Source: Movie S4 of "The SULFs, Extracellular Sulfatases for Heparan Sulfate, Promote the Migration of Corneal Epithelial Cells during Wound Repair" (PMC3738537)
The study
The authors study SULF1 and SULF2, extracellular enzymes that remove 6-O-sulfate groups from heparan sulfate chains, in corneal epithelial wound repair, using mouse corneas and cultured mouse and human corneal epithelial cells.

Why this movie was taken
It is the control for a SULF2 knockdown experiment. THCE cells (SV40-immortalized human corneal epithelial cells) transduced with a control shRNA were grown to confluency on uncoated plastic 24-well plates and scratched with a 10 µL pipette tip. The companion movie shows cells with SULF2 shRNA1. Single panel, grayscale transmitted light (the methods say bright-field, the related figure phase-contrast), 10× objective, no fluorescent marker; 37°C, 5% CO2. Illumination is uneven, bright at left and dark at right. The methods give one image every 15 min, but the file has 315 frames, so the real interval and duration are unsure. No clock or scale bar is visible in the first and last frames.

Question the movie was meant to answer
How do the control cells at and behind the scratch edges behave over time, and what happens to the gap?

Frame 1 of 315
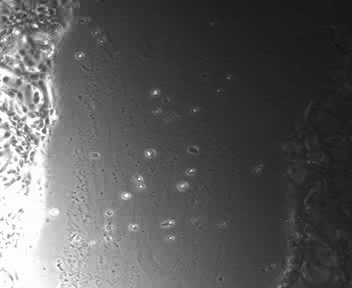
Two confluent sheets of human corneal epithelial cells face each other across a fresh scratch, a simple model of a corneal abrasion. In the cornea, the epithelium covers such a defect mainly by migration: cells at the margin lose neighbours on one side, extend lamellipodia over the exposed surface and pull followers along through cell-cell junctions, while division behind helps restore cell number. In other work, wounding releases ATP and sheds EGFR ligands such as HB-EGF that drive this response. Heparan sulfate on the cells and matrix binds many such factors, and SULF2 tunes that binding by clipping off 6-O-sulfates. These control-shRNA cells should keep their SULF2, so they set the baseline repair against which the knockdown is judged.

The sheets have probably not begun to advance: the better-lit margin is abrupt, with a bright rim that may be cells lifted or bunched by the tip, and no broad lamellipodia are resolved. The opposite margin is too dark to judge well. Between them, the plastic carries scattered rounded, refractile bodies, probably dislodged or dying cells, and speckled tracks parallel to the wound, likely residue or scoring left by the tip. Because the plastic was uncoated, migrating cells must grip adsorbed proteins or matrix they deposit themselves.

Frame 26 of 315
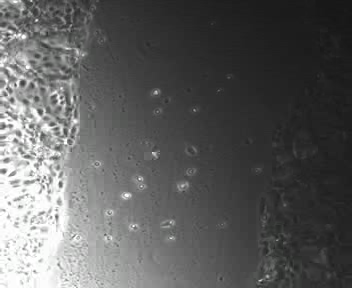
Both epithelial sheets have begun closing the wound by collective migration, and they start at once. Cells just behind the better-lit margin move fastest in the first pictures, by nearly half a cell spacing per picture, and are about a third slower by the end of this interval. The front stays continuous with no cells breaking away, and the dim opposite margin also encroaches. Each recorded picture is held for about five frames, so only five picture intervals have passed, or 75 minutes if the stated 15-minute interval holds. Most loose bodies on the plastic hold their positions, so this is cell movement rather than stage drift. The sheet reaches one such body near its upper edge and overtakes another lower down.

The bright rim fades while cells behind it look broader and flatter, with distinct dark nuclei. The quick start probably reflects relaxation from crowding or scratch damage plus spreading through Rac-driven actin protrusion and new integrin adhesions, while cadherin junctions keep followers coupled. Movement of rows behind the edge supports coupling, although thin lamellipodia are not resolved and pushing from the crowded sheet could contribute. No division is clear, so spreading and migration best explain this early gain. SULF2's contribution cannot be judged from the control alone.

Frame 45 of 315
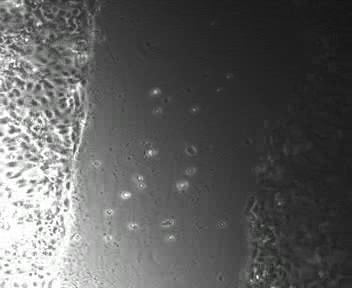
Both epithelial sheets keep closing the wound as cohesive fronts, so the control cells are sustaining migration beyond the first spreading response. The opposite margin, clearest low in the field, advances at least as far as the better-lit one. Higher up it reaches a loose body that had lain ahead of it, while most other bodies stay put.

The better-lit front is also reorganising. A cluster of marginal cells that bulged into the wound becomes a smoother edge, its cells drawn out parallel to the margin behind a sharp bright border. This suggests tension shared between neighbours through cadherin junctions, perhaps by an actomyosin cable like those at other epithelial wound edges, although a thick or slightly lifted edge could look similar. Adjacent stretches carry a thin, pale fringe, probably lamellae gripping the plastic, so crawling and edge tension may act together. No cells clearly break away, and no division is resolved.

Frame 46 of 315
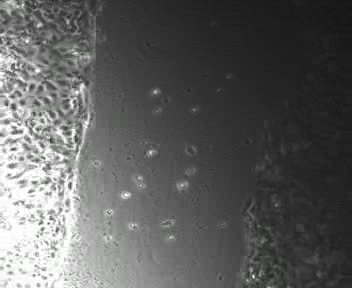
Both epithelial sheets take another short step into the wound as mechanically coupled units. The stretched marginal cells with the bright border move forward with their outline and neighbours almost unchanged, and recognisable cells several rows behind move by a similar distance, while some deeper cells lag. The opposite margin shifts the other way, toward them, and the loose bodies on the plastic between stay put, so this is true convergence of two sheets rather than stage drift.

Matching movement across rows suggests that followers are not just being stretched by the leaders. They probably crawl too, with cryptic lamellipodia beneath their neighbours, while cadherin junctions transmit pull between rows, although relief of crowding could add a push. The smooth border advances without bulging or rounding up, so any tension along it is not holding the front back. This is one step between recorded pictures, each held for about five frames. Cells near the better-lit margin cover roughly a fifth of a cell spacing in it, about half their initial pace, so the front is not accelerating.

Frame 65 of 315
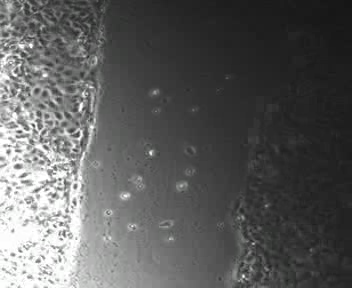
Both epithelial sheets keep migrating into the wound as intact fronts, so the control cells are sustaining coordinated crawling. The margins advance by broadly similar distances while the loose bodies between them barely shift. Low in the wound, the better-lit sheet overtakes one such body, and no cells break away.

The stretched marginal cells are carried forward still aligned with the edge and joined to their neighbours. A thin, pale fringe now shows more clearly ahead of their bright border, probably a lamella gripping the plastic. This favours protrusion as the main drive here, with any actomyosin tension smoothing the edge rather than closing the gap by itself. Followers stay packed behind the margin, and many can be traced moving with it, consistent with cadherin coupling and their own traction. A few bright, rounded cells lie within the better-lit sheet. They could be dividing or dying, but no daughters are resolved, so migration still best explains the gain.

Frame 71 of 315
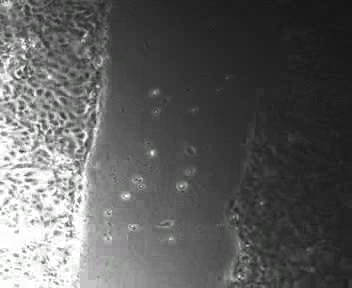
Both epithelial sheets keep converging by collective crawling. The margins advance by similar amounts while most loose bodies hold their places, so the two fronts are again closing on fixed plastic. The interval holds two recorded steps, and the better-lit cells move almost equally in each, by about a quarter of a cell spacing. Between steps the picture is simply held, so the jumps are not bursts of migration.

In the better-lit sheet, the stretched marginal cells remain joined and aligned with the edge. Along the upper stretch their bright border is less conspicuous and a pale fringe lies ahead of it, consistent with a flattening margin pulled by lamellae. Several followers there now look drawn out toward the wound, which suggests that tension passes back through cadherin junctions while they crawl themselves.

One elongated body on the plastic seems to extend slightly, so it may be a surviving cell that has attached rather than debris. No division is resolved.

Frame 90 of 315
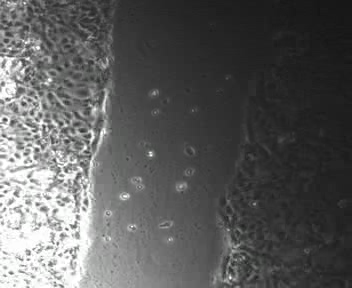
Both epithelial sheets keep crawling inward without losing cohesion. The opposite sheet gains slightly more ground in its lower half, while the better-lit sheet creeps forward until it almost touches a small loose body just ahead of it. The other bodies stay essentially fixed, and no cells leave either front.

Along the upper part of the better-lit margin, the bright border sharpens again beside elongated marginal cells, leaving a narrower pale fringe. The earlier impression of a flattening edge was therefore not lasting. These cells probably alternate between spreading a lamella and thickening or contracting along the edge, though focus also affects the border. Some followers behind them look broad and flat, so spreading may still help cover the gap.

Bright, granular cells gather behind and at the better-lit margin, perhaps crowded, dividing or dying; no daughters are resolved. The elongated body on the plastic is compact again, weakening the suggestion that it was a spreading cell.

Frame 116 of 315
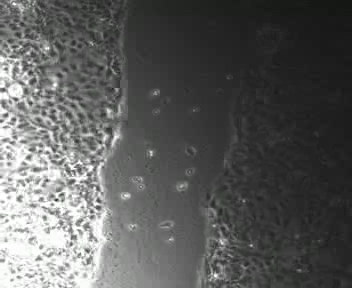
Both epithelial sheets keep crawling inward at similar rates, and the gap narrows by roughly a fifth without any cell leaving a front. The better-lit sheet reaches the small body it had nearly touched, then two more lower down, while the bodies farther out stay fixed.

One of those bodies loses its crisp, refractile outline while still slightly ahead of the bright border. A thin lamella, too flat to resolve, probably contacts it first, although compression can also blur it. The crawling front thus runs over debris instead of stalling there.

Deep in this sheet, a spindle-shaped cell pointing toward the wound advances at least as far as the margin, and a large rounded cell is also carried along. Followers therefore keep pace many rows back, consistent with their own traction plus junctional pull. The stretched marginal cells keep only a shorter bright border, so any shared edge tension is probably local. In the opposite sheet, the whorl of cells low in the wound becomes less distinct, perhaps rearranging. No division is resolved.

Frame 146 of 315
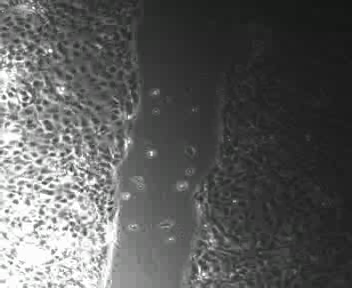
Both epithelial sheets continue steady collective crawling, narrowing the gap by roughly another quarter with about equal contributions from each side. The opposite sheet overtakes a small body at its upper margin. Farther down, its cells form a blunt bulge that keeps the lead without separating, perhaps locally stronger protrusion held back by junctions.

In the better-lit sheet, the lower margin changes from uneven to a long, smooth, bright border while it advances. Just above, a pale fringe precedes tightly packed cells. Lamellae probably provide traction while shared edge tension evens the front, although a thick margin would also look bright. Followers move up with the edge, so the sheet is not simply thinning.

The large rounded cell deep in this sheet fades and disappears. It may have detached, lysed, flattened or divided; no daughters are resolved. The opposite sheet's whorl was clear again soon after the last note, so its earlier fading was probably compression rather than rearrangement.

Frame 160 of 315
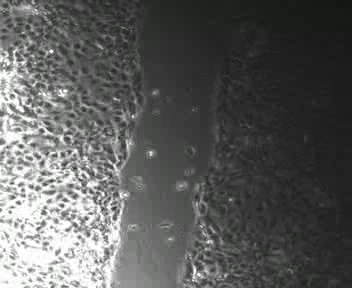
Both epithelial sheets keep crawling inward, narrowing the gap by roughly another tenth, but different parts of each front now contribute unequally. In the opposite sheet, the blunt bulge almost stalls while the margin above it moves up, so the bulge loses some of its lead. Cells along its tip become clearly outlined and elongated parallel to the edge. Tension shared through their junctions probably restrains them while neighbours catch up, although weaker local traction would look the same.

In the better-lit sheet, the lower front advances until it touches the small body just ahead, and followers move with it. Its long, smooth border breaks into a bumpier outline of individual cells, so any cable-like tension there was temporary and protrusion probably varies from cell to cell. Higher up, stretched marginal cells meet at a shallow notch, which moves forward but persists, suggesting that their junctions hold under load. No cell breaks away, and no division is resolved.

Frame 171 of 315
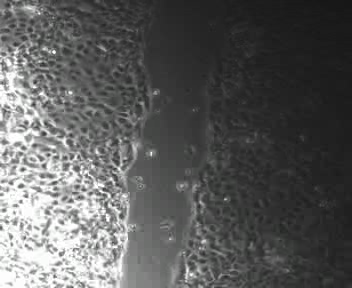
Both epithelial sheets keep up steady collective crawling, narrowing the gap by roughly another fifth over most of its length with similar gains from each side. The opposite sheet's blunt bulge is the exception: it still barely advances while cells above and below it move up, so that front straightens. The bulge is probably held back by its neighbours or by weaker grip. Below it, a broad pale fringe precedes the cell bodies, probably lamellae gripping the plastic.

In the better-lit sheet, the lower margin advances as a unit, passing one fixed loose body and pressing against the next. Its bumpy outline becomes straight and bright-edged again, so any tension that evens this front probably comes and goes. At the notch, cells lag those just above, which broaden and bow outward. Their borders converge on the notch without tearing, consistent with junctions bearing a local load. No cell breaks away, and no division is resolved.

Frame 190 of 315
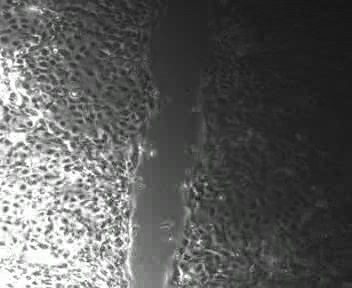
Both epithelial sheets sustain collective crawling, narrowing the gap by roughly another quarter with comparable gains from each side. In the opposite sheet, the blunt bulge, which had nearly stalled, moves again and reaches the bright loose body ahead. Its pause was therefore temporary, arguing against a lasting failure of grip; changing adhesion or release of junctional restraint could explain the restart. Above it, a pale fringe leads the cell bodies, probably lamellae spreading over the plastic.

In the better-lit sheet, cells below the notch gain on those above and reach the loose pair ahead, making the notch shallower. The stretched cells there become narrow strips along the edge but stay joined, so neighbours probably even out the front through shared tension and local crawling. Two bright bodies farther back advance less than the margin. If they ride with the cells beneath, the sheet is stretching or spreading somewhat, besides moving forward. No cell breaks away, and no division is resolved.

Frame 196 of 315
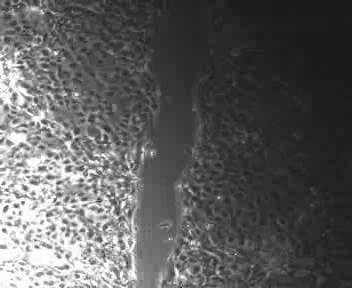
Both epithelial sheets continue collective crawling, narrowing the gap by up to about a fifth where both margins can be traced. The change comes in two recorded steps of similar size, with each sheet moving toward the other by less than a fifth of a cell spacing per step, so there is no burst of migration.

In the opposite sheet, the bulge that had restarted keeps advancing, and the margin above moves with it. The bright body at its tip moves inward too, while loose bodies nearby stay fixed, so it is probably stuck to the front or is a rounded marginal cell rather than anchored debris. Near the bottom, a pale fringe again leads the cell bodies, consistent with lamellae providing traction.

In the better-lit sheet, the lower margin advances as a smooth, bright-edged unit and begins to cover the loose pair. Cells around the notch still converge on it without tearing, so their junctions probably keep sharing load as neighbours crawl. No cell breaks away, and no division is resolved.

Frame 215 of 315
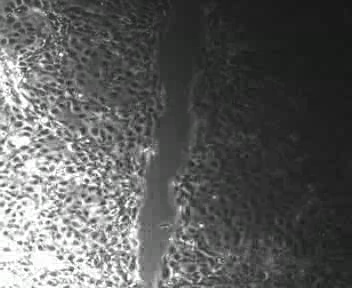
Both epithelial sheets keep crawling together, narrowing the gap by roughly a quarter to a third, so the control cells have not lost migratory drive as the wound nears closure. In the better-lit sheet, cells below the notch gain more ground than those just above. They draw level with the fixed loose pair and cover the speckled track on the plastic, while the notch becomes shallower. Lagging cells have thus caught up without tearing from their neighbours, consistent with local crawling plus load shared through cadherin junctions.

In the opposite sheet, the bulge advances with its bright body, strengthening the view that this body is attached to the front. Cells behind it are crowded and sharply outlined, while a broad pale fringe above suggests flatter lamellae. A bright body several rows back moves only about half as far; if it rides with its cells, spreading adds to migration here. A few bright-rimmed oval cells near the better-lit margin might be rounding, but no division is resolved.

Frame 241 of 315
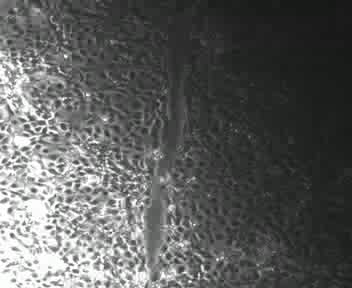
Both epithelial sheets keep crawling until the wound is a narrow slit, losing roughly 55–65% of the remaining width where both margins are clear, with gains from each side. The last recorded step matches the modest pace of those before it, so there is no late burst; cells near the better-lit margin now move at only about a quarter of their initial pace. The opposite sheet's bulge, carrying its bright body, almost touches the better-lit sheet, and the margins also nearly meet at the lower end. Closure is therefore likely to start at several points, but no fused junction is resolved and neither front has stopped, so contact inhibition is not yet evident.

In the better-lit sheet, the loose pair, until now fixed, travels inward with the margin. The front has probably swept it up rather than simply covered it. Just below, a narrow marginal cell lies along the edge, outlined brightly and still joined to its neighbours. It may be sharing tension across the notch, while pale fringes at facing margins suggest that lamellae still supply traction. No cell breaks away, and no division is resolved.

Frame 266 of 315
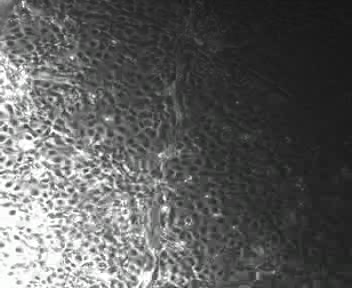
The two epithelial sheets are now meeting, turning migration into junction formation. The opposite sheet's bulge contacts the better-lit sheet first, dividing the slit into two. The lower end then narrows to a seam of elongated cells, while facing cells above the bulge fill most of the old notch. Closure thus begins at separate points and spreads from them, and the pocket left below the bulge is a narrow lens that is still shrinking. Where cells meet, opposing lamellae probably touch, form cadherin contacts and damp protrusion by contact inhibition, although a stable junction cannot be resolved.

The stretched, bright-edged marginal cells beside the notch give way to more polygonal outlines, consistent with lost free-edge tension, though a video refresh exaggerates how abruptly this appears. The swept-up loose pair ends as bright debris caught in the seam. One bright-rimmed round cell appears in the opposite sheet, near the remaining slit; it may be dividing or dying, but no daughters are resolved.

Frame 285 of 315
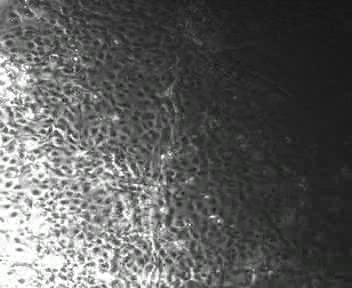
The two epithelial sheets are sealing the last pocket, so the control cells have now rebuilt near-continuous cover. The lens-shaped gap below the bulge narrows gradually from both sides until only a bright linear seam remains, and the lower end fills with cells elongated along the join. Above the bulge, narrow strips of cells still line the former slit, and a tiny opening there cannot be excluded.

Contact does not stop the cells behind it. Better-lit followers keep moving toward the join at roughly three quarters or more of their speed just before contact, while those in the opposite sheet drop to less than half, so the sheets still converge. Behind the first contact site, cells of the better-lit sheet become slender and bright-edged, pointing toward the seam. Crowding by cells still arriving could reshape them, although new cadherin contacts might also pass traction across the join and draw them inward. Debris stays lodged at the seam.

In the opposite sheet, the bright-rimmed round cell shows its ring less clearly and no daughters are identifiable, so its fate remains unknown. Migration and spreading still account best for closure.

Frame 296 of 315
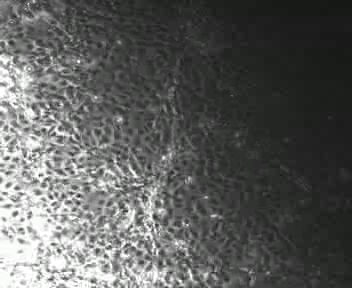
The epithelium has passed from closing the wound to remodelling the join, but migration is only slowing, not over. Cells on both sides still drift toward the seam, about half as fast as just before contact when the two are added together, and the better-lit side moves at least as fast as the other. Contact inhibition, with new cadherin contacts damping Rac-driven protrusion, could explain the gradual slowing, though junctions remain unresolved and speed had been falling before the sheets met. Continued arrival at a closed seam should compress the cells there.

Above the first contact site, the bright, forked meeting point at the upper end of the old slit shrinks to a thin line, and narrow strips of cells remain below it. Any tiny opening there has probably sealed, although a video refresh makes the change look abrupt. The straight seam below breaks into short, irregular bright outlines, consistent with cells interlocking across it. The slender cells pointing toward the join persist, as expected if tension or crowding has not yet relaxed. No division is resolved.

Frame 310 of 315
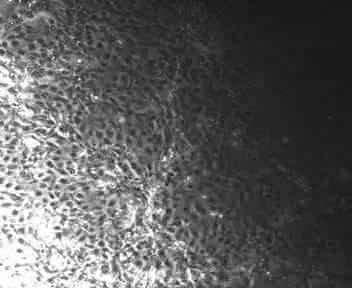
The epithelium is now a continuous sheet remodelling in place, while its convergence slows further without stopping. Cells of the better-lit sheet near the join almost come to rest, but those of the opposite sheet keep drifting toward the seam by a small fraction of a cell width per picture. Together the sheets still approach at roughly a third to a half of their pace just before contact. This gradual, uneven slowing is compatible with contact inhibition but also with crowding that resists the last arriving cells, and no cells are seen piling over one another.

The lower seam loses its straight, bright course and gives way to mostly polygonal outlines, making the two sheets hard to tell apart there. Cells probably exchange neighbours and extend cadherin contacts across the join. Around the first contact site, the fan of slender cells thins to a few, suggesting that local tension or crowding is partly relaxing, although patchy compression exaggerates such changes. Debris stays lodged nearby, and narrow cells still mark the upper slit, so cobblestone order returns unevenly. No reopening or division is resolved.

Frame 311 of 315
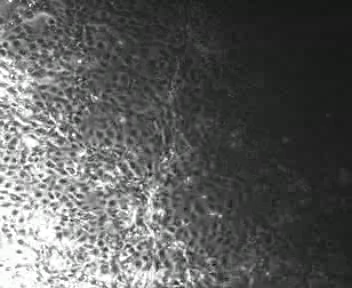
The epithelium stays continuous and nearly stationary on the better-lit side, where recognisable nuclei deep in the sheet keep their places and neighbours across this one recorded step. The opposite sheet is not yet quiet: its cells near the join still shift toward the seam by well under a tenth of a cell spacing. Contact inhibition acting through a mechanically coupled layer could have stilled the better-lit followers, but the asymmetry suggests that the two sheets settle at different times. A small stage shift could exaggerate it, since no bare plastic is left as a reference.

Many outlines change slightly at once because a new recorded picture arrives in coarse form, so one bright-edged cell becoming clearer or an elongated cell looking rounder cannot be read as sudden shape changes. Thin bright borders and narrow cells remain along the upper slit, probably still stretched along the join while their new junctions mature and neighbours rearrange. No reopening or division is resolved.

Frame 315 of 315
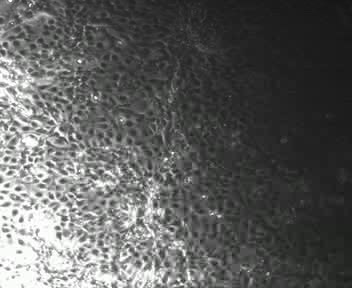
The epithelium ends the movie as a closed layer, but this last stretch adds no new time point: the same recorded picture is held, and the visible change is a sharper copy of it. The unchanged positions of nuclei and bright bodies therefore cannot show that migration has stopped. At the last real step the opposite sheet was still edging toward the join.

The sharper view reveals uneven recovery. Much of the better-lit sheet is close-packed and polygonal, but narrow cells still line the upper slit and a few slender cells converge near the first contact site. Residual tension or crowding probably persists while junctions mature.

No reopening or division is resolved. Across the movie, control cells closed the gap by cohesive crawling, probably with some spreading, and slowed gradually before and after the sheets met. Division hidden by the resolution could have contributed, and SULF2's role can be judged only against the knockdown.

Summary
Two corneal epithelial sheets closed the scratch by collective migration. Marginal cells probably gripped the plastic through flat lamellae, while cadherin junctions and the followers' own crawling kept rows together. Near mid-field, the gap shrank to about two thirds of its starting width by frame 71 and a little over a quarter by frame 171. Both sides contributed and no cell was seen leaving a front, but the pace fell throughout: better-lit cells near the margin moved nearly half a cell spacing per picture at first, about half that by frames 41–71 and a quarter of it near closure. Bulges, notches and smooth bright borders came and went, suggesting that neighbours balanced protrusion with shared edge tension. The sheets nearly touched by frame 241, had met at separate points by 266, and sealed the last clear pocket around 285. Cells behind the join then kept converging, more and more slowly, while the join remodelled. Each recorded picture is held for about five frames, so the file contains 63 pictures. At the stated 15-minute interval that is about 15.5 hours, with closure near 14 hours. SULF2 activity was not visible.

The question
The movie answers clearly what happens to the gap: control cells close it completely, within the limits of resolution. Frames 1, 71 and 171 show both margins advancing over plastic marked by fixed loose bodies; 266 shows contact and 285–315 show sealing and slowing. In the companion SULF2-knockdown movie, with the same number of pictures, about half of a narrower starting gap remains open at the end.

It answers only partly how cells behave behind the edges. Rows moving together (46, 65, 116) indicate active, coupled migration, but lamellipodia, junctions and divisions are unresolved, and one margin is dark. Migration with spreading best explains closure; hidden proliferation is not excluded. This control alone cannot show what SULF2 contributes, and one movie of each kind is not a replicated comparison. Without a scale bar, there is no absolute speed.

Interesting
1. Marginal cells gained and lost smooth, bright borders (146–171), and a lagging notch caught up (190–215). Intermittent actomyosin tension may straighten the front. Confidence: moderate for the shape changes, low for the mechanism. Live actin and myosin imaging with laser cuts along the edge would test it.

2. The sheets stayed closely packed while covering a large area (71, 171, 315), although late in closure deep rows moved only about half as fast as the margin. Cells may have come from beyond the field, spread, or divided unseen. Confidence: moderate, because overexposure prevents reliable counting. Nuclear tracking in a wider field, with and without a division blocker, would separate these.

3. Contact did not halt the sheets. Cells behind the join still converged at about half the speed just before contact around frames 286–296, and more slowly at the last real step (310–311), while slender and narrow cells persisted at the seam. Followers may keep crawling until crowding stops them. Confidence: moderate for the motion, low for its cause. E-cadherin imaging, traction microscopy and cuts across the seam would help.

